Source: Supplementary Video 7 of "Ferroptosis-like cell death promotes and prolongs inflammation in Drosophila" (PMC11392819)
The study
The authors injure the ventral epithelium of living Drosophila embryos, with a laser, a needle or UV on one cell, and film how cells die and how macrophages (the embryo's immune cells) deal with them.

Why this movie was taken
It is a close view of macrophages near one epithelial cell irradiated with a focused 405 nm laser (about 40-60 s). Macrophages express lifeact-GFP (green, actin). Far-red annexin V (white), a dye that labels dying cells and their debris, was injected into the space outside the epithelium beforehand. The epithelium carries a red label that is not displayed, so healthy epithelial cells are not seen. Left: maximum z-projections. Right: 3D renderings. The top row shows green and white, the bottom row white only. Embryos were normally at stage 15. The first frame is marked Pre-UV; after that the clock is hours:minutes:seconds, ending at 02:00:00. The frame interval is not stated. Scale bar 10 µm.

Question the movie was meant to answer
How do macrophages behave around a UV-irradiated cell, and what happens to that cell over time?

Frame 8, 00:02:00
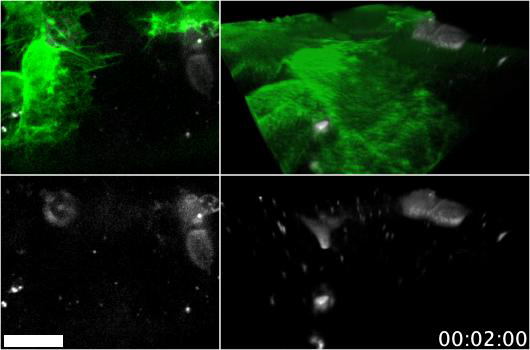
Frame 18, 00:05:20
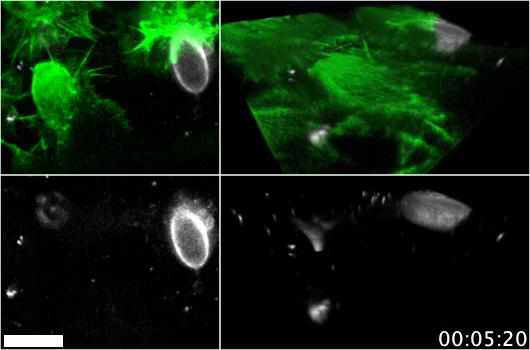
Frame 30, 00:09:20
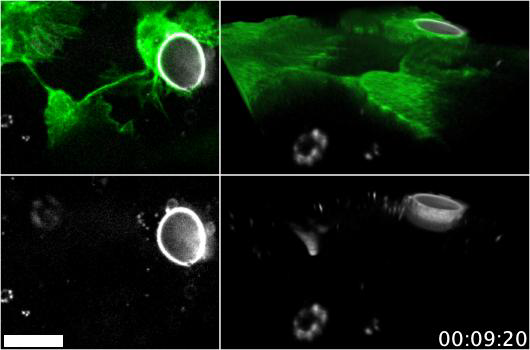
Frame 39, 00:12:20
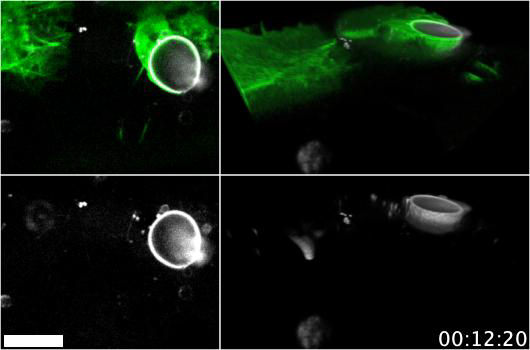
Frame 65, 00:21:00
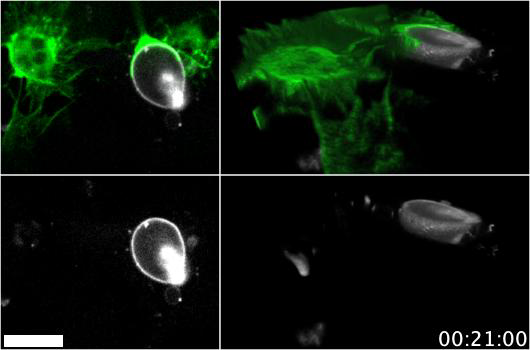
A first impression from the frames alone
One dying cell keeps two physically different compartments for over an hour. Seen: a round, dim body with an annexin rim stays attached to a dense pole that brightens and spreads from about 12 min, although the rim dims over the same period. Known: bleaching would dim both, so the dense pole must gain binding sites or access. Inference: the balloon is a giant, largely sealed bleb and the dense pole is the ruptured original cell body. Cell death would then be split, with one compartment open and one still able to hold pressure. This would question treating annexin-positive as one state.

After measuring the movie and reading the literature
Dying cell's dense pole is probably its tether
A UV-killed fly skin cell shows a thin-rimmed balloon beside a very bright clump, but in the cells that can be checked the nucleus usually lies in the balloon and the clump looks like the squeezed remnant tethered to the skin, so the idea of one sealed and one burst compartment is not supported.

What would decide the claim cannot be tested here: there is no large tracer, no bleaching exchange and no organelle marker. The verdict concerns geometry and small-dye entry only.

The two-part shape is real in this cell. By about 11 minutes a thin annexin ring carries a bright clump, and both persist beyond an hour. The opposite time courses are not established. The clump is saturated, so only its area can be followed. Its main rise begins at frame 52->53, where the outline jumps from 2933 to 3380 pixels and the 3D view changes most, consistent with a stack shift. The rim dims mainly later, from 252 to 84, and recovers by frame 139. A satellite bleb fades too, though proportionally less.

The clump is best read as the apical remnant tethered to the epithelium (about 70%). Z-slices show this directly in one of one cell. Video 2, very probably that same cell, shows a macrophage dragging the ring away and leaving the clump. Fig. 2h shows unengulfed debris beside a ring in another cell. Without macrophages, ring and clump coexist at 10-60 minutes, and the ring alone remains at 120 minutes, in one of one cell.

The sealed-bleb reading predicts that the nucleus stays in the dense body. In five of six cells it lies inside the ring instead: Video 4 and four of four genotypes in Extended Data Fig. 2d. The exception, at 15 minutes, has a SYTOX body in the dense part. In Video 4, the one cell that can be timed, SYTOX reaches 73% of its maximum by 6 minutes, while the body doubles in area only by about 11 minutes. The dead cell was leaky to a small dye before ballooning.

Evidence against my reading: the saturated area grows early in all three UV movies before falling, so annexin may also reach internal membranes there. Antibody to 4-HNE labels the clump but not the engulfed ring in Fig. 2h, which the authors attribute to envelopment. The clump is faint or not evident in Extended Data Figs. 2d and 4b. Video 4 overlaps are projections.

The nearest paper is the source itself, which reports the swelling, the tether and the scar. In culture, ferroptotic cells also form a single swelling bleb before breakdown. What remains new is the two-compartment reading. It is not refuted for large molecules, but the available counts mostly go against it.

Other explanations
(A) Sealed giant bleb plus ruptured cell body (first reader): about 8%. For: the balloon stays round; 1 of 6 cells has its SYTOX body in the dense part; 4-HNE labels the clump only. Against: 5 of 6 cells have the nucleus inside the ring; SYTOX enters before ballooning in 1 of 1; diffuse SYTOX extends into the balloon in Extended Data Fig. 3c. SYTOX is small, so exclusion of large molecules is untested.
(B) Annexin reaching internal membranes in or near the tether, adding to the clump: about 35% as a contributor, not exclusive of the main explanation. For: saturated area grows early in 3 of 3 UV movies. No organelle marker tests it.
(C) Display and focus alone: about 10% as the whole story. Saturation, the frame 52->53 change and fading weaken the time courses, but the clump exists in other cells.
(D) A separate dead neighbour touching the balloon: about 3%. In Videos 2 and 4 both parts arise from one irradiated cell.

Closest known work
Nearest: PMC11392819 (source, opened). Same structure, described as a swollen extruded corpse with tether and scar. Left as new: only the two-permeability-compartment reading, which is untested and mostly disfavoured.
PMC8167089 (opened, passages): ferroptotic cultured cells round up and form a single swelling bleb before complete membrane breakdown; nanopores and osmoprotectant delay per abstract. Differs: culture, no tether.
PMC6294780 (opened, passages): balloon-like protrusions at loss of membrane integrity in pyroptosis; inner and outer annexin staining could not be told apart. Differs: other death mode, no tether.
PMC5459805 (opened, passages): annexin-positive ballooned part attached to a spread part in platelets; a loose analogue.
PMC10987646, PMC10657445 (abstracts only): NINJ1 in ferroptotic membrane rupture; mechanism, not this geometry.

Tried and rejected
Correction to my first submission: it said the dense part did not brighten in either UV movie. Full curves show early growth then fall in 2 of 2.
Rim versus pole as a bleaching test: rejected, pole saturated and view changes at frame 52->53. Single-threshold segmentation lost the dim rim after about frame 98; redone. First SYTOX overlap counted a panel border (0.55); 1.00 once removed. No exact duplicate frames. Searches on bubbling death and giant blebs gave nothing closer.

